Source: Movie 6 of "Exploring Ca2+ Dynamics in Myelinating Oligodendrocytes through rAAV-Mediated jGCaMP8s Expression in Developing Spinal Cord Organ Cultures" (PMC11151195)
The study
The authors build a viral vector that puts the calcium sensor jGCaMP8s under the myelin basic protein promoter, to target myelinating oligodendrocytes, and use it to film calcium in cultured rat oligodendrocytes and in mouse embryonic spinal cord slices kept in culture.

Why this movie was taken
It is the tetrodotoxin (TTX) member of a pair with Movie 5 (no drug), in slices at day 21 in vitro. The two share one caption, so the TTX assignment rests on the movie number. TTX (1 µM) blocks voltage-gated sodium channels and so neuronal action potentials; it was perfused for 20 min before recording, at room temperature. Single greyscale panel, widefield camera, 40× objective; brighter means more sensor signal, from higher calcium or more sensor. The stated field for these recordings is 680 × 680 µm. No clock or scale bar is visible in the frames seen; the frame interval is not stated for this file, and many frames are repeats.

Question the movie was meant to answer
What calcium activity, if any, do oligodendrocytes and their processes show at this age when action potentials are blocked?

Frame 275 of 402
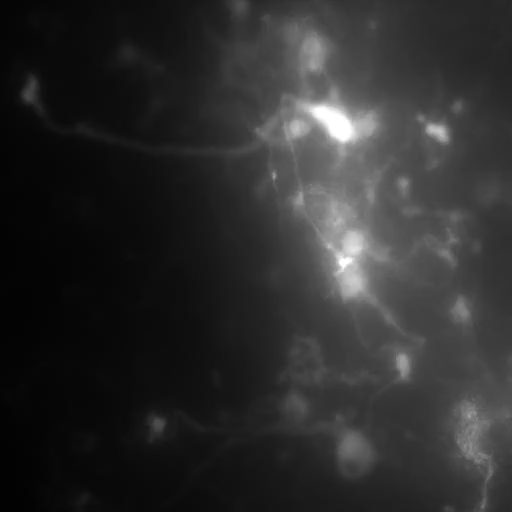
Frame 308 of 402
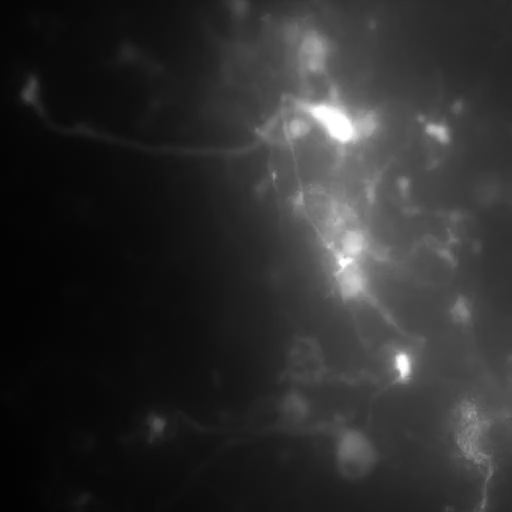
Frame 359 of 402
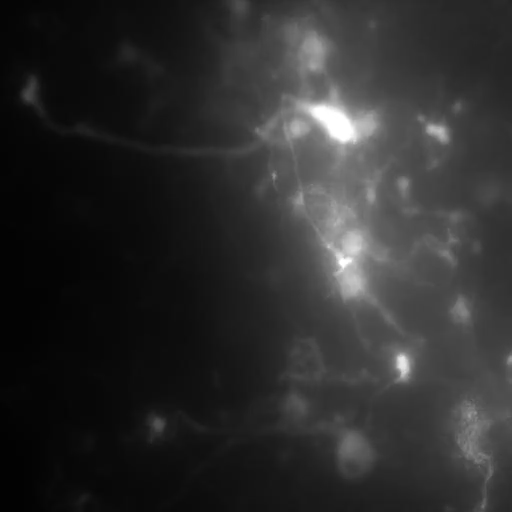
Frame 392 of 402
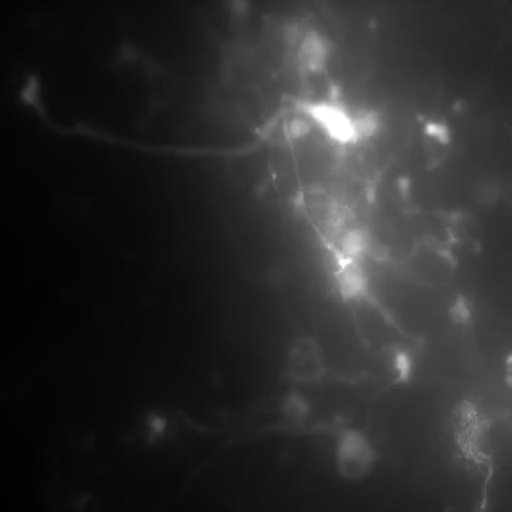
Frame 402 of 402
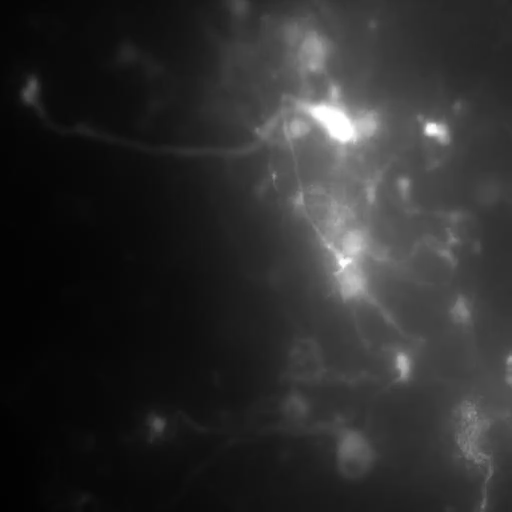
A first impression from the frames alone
Two-phase, slow whole-soma calcium rise under presumed action-potential block. Seen: the soma steps up at about 230-245, holds, climbs to saturation by about 308, stays there to about 335, then fades but ends above its starting level. Its outline and position are stable and its neighbours do not rise with it. Established: cultured oligodendrocyte-lineage cells can make spontaneous transients from store release and store-operated entry. Inference: a partial first rise held for tens of frames and then escaping into a larger one suggests threshold behaviour, such as primed store release or recruited entry, without spikes. Early stress or injury is the main alternative.

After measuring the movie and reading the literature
One glial cell lights up in two steps
In a spinal cord slice presumed to have its nerve impulses blocked, one small myelin-type cell (one event in one cell) brightened a little, paused, brightened about seven times more, then partly faded; why it did so was not tested, and stepped brightening also occurs at other sites, including in the drug-free movie.

The mechanism proposed for this event cannot be tested here: no store or entry blocker, no viability dye on this cell, no raw data. What can be tested is whether the event is real, and it is, as one event in one cell.

The cell is quiet for about 230 frames, takes a small step at 233-247, stays near that level until about 279, climbs to a peak by about 311, then falls from about 328 without fully recovering. The centre clips, so I rebuilt the height from unclipped pixels: the first step is about 15% of the peak, and the peak is about 2.4 times the background-subtracted resting signal.

The large rise is not optical. Total light increases in every aperture, soma sharpness is stable, and movement is under half a pixel. The intermediate level is reproduced by the refreshed frame 251; its perfect flatness is compression. Against a clean reading, a neighbouring sheath sharpens slightly during the first step and then returns, so a small focus contribution there is possible. The surroundings brighten with the cell, and several distant structures change at overlapping times, so the claim that neighbours stay still is only partly right.

Movie 5 is the same field without drug. There this soma never varies by more than four levels. One cell in one pair of recordings cannot show whether that difference is chance, drug or stress. Stepped rises are not special to TTX: the hold detector fired at 3 of 3 hand-picked Movie 5 sites, 2 of 4 in Movie 4 and 0 of 2 in Movie 3, although codec steps inflate these counts and not all sites are somata.

The best reading is a spontaneous, slow calcium transient filling one soma, which fits the paper's finding that event frequency survives TTX. Injury is the main rival; 72% recovery argues against late-stage death, not against stress. A threshold is possible, but two overlapping transients give the same trace.

The paper shows this field in Fig. 4B and boxes a thin process running from just below this cell, but not the soma. The nearest known result that I opened is slow, TTX-resistant, store-dependent transients in striatal astrocytes and putative neurons; oligodendrocyte cultures show store-linked local transients without somatic ones, and soma events are called relatively rare. What is left is a different cell type and a two-step form seen once, within a limited search. Times in seconds, about 1.5-1.8 s per frame, are inferred.

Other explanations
1. Two overlapping or successive independent transients, with no threshold link (a variant of the best explanation): at least as likely as threshold escape, since stepped and multi-peaked traces occur at 7 of 12 other sites, some by codec.
2. Early stress or photodamage: about 15%. For: at least 20 min TTX at room temperature under lamp light, silent in Movie 5, ends above baseline, unusually large. Against: 72% recovery, no rounding or blebbing seen by eye in the frames viewed. No viability image of this cell exists; the paper's PI staining is on other samples or on the separate longitudinal cells.
3. Focus shift: under 5% for the large rise (flux rises in every aperture); a small contribution to the first step is possible (sheath sharpness change).
4. Codec artefact: under 5% for the intermediate level (frame 251); likely for its perfect flatness.
5. Light scattered from another cell: under 3%; the change is strongest at this soma.

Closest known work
Nearest opened: PMC3893197 (passages): spontaneous slow calcium transients up to about 200 s in striatal astrocytes and putative neurons, resistant to 1 uM TTX, mainly store release, mGluR5-dependent, with varied shapes. What is left as new: the cell type and tissue, and the two-step somatic form, seen once.
PMC11151195 (source, opened): oligodendrocyte events persist in TTX at DIV21; differs in analysing processes.
PMC7438061 (passages): store-release and store-operated local transients in cultured oligodendrocytes without neurons; explicitly lacks somatic transients and contrasts this with Krasnow 2018 (not opened).
PMC10767123 (passage): oligodendrocyte soma events exist but are relatively rare; culture, no TTX or shape analysis.
PMC5585307 (passages): store-operated entry in optic nerve oligodendrocytes and astrocytes; mechanism only.
PMC12148935 (search words gave only a reference list): not used.
PMC6927941 (abstract only): slow store-operated oscillations up to about 300 s in striatal neurons.

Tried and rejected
Focus shift: rejected for the main rise by flux and sharpness; small local sharpness changes at the first step remain. Lateral drift: 0.4 px or less. Codec plateau: intermediate level survives frame 251, flatness does not. Clipping: corrected from unclipped pixels. Spread into the thin process: raw light follows the soma, but flank-subtracted contrast changes only a few quantised levels, so no claim. Synchrony with (y132,x260): overlaps the first phase, chance not excluded. Hold detector: finds the target (33 frames at 18% of rise) and 7 of 12 other hand-picked sites, but codec steps mean it cannot count true plateaus. Matching the soma to the Fig. 4F TTX trace: rejected on shape and timing. Not possible here: raw data, store and entry blockers, calcium-free medium, viability of this cell.

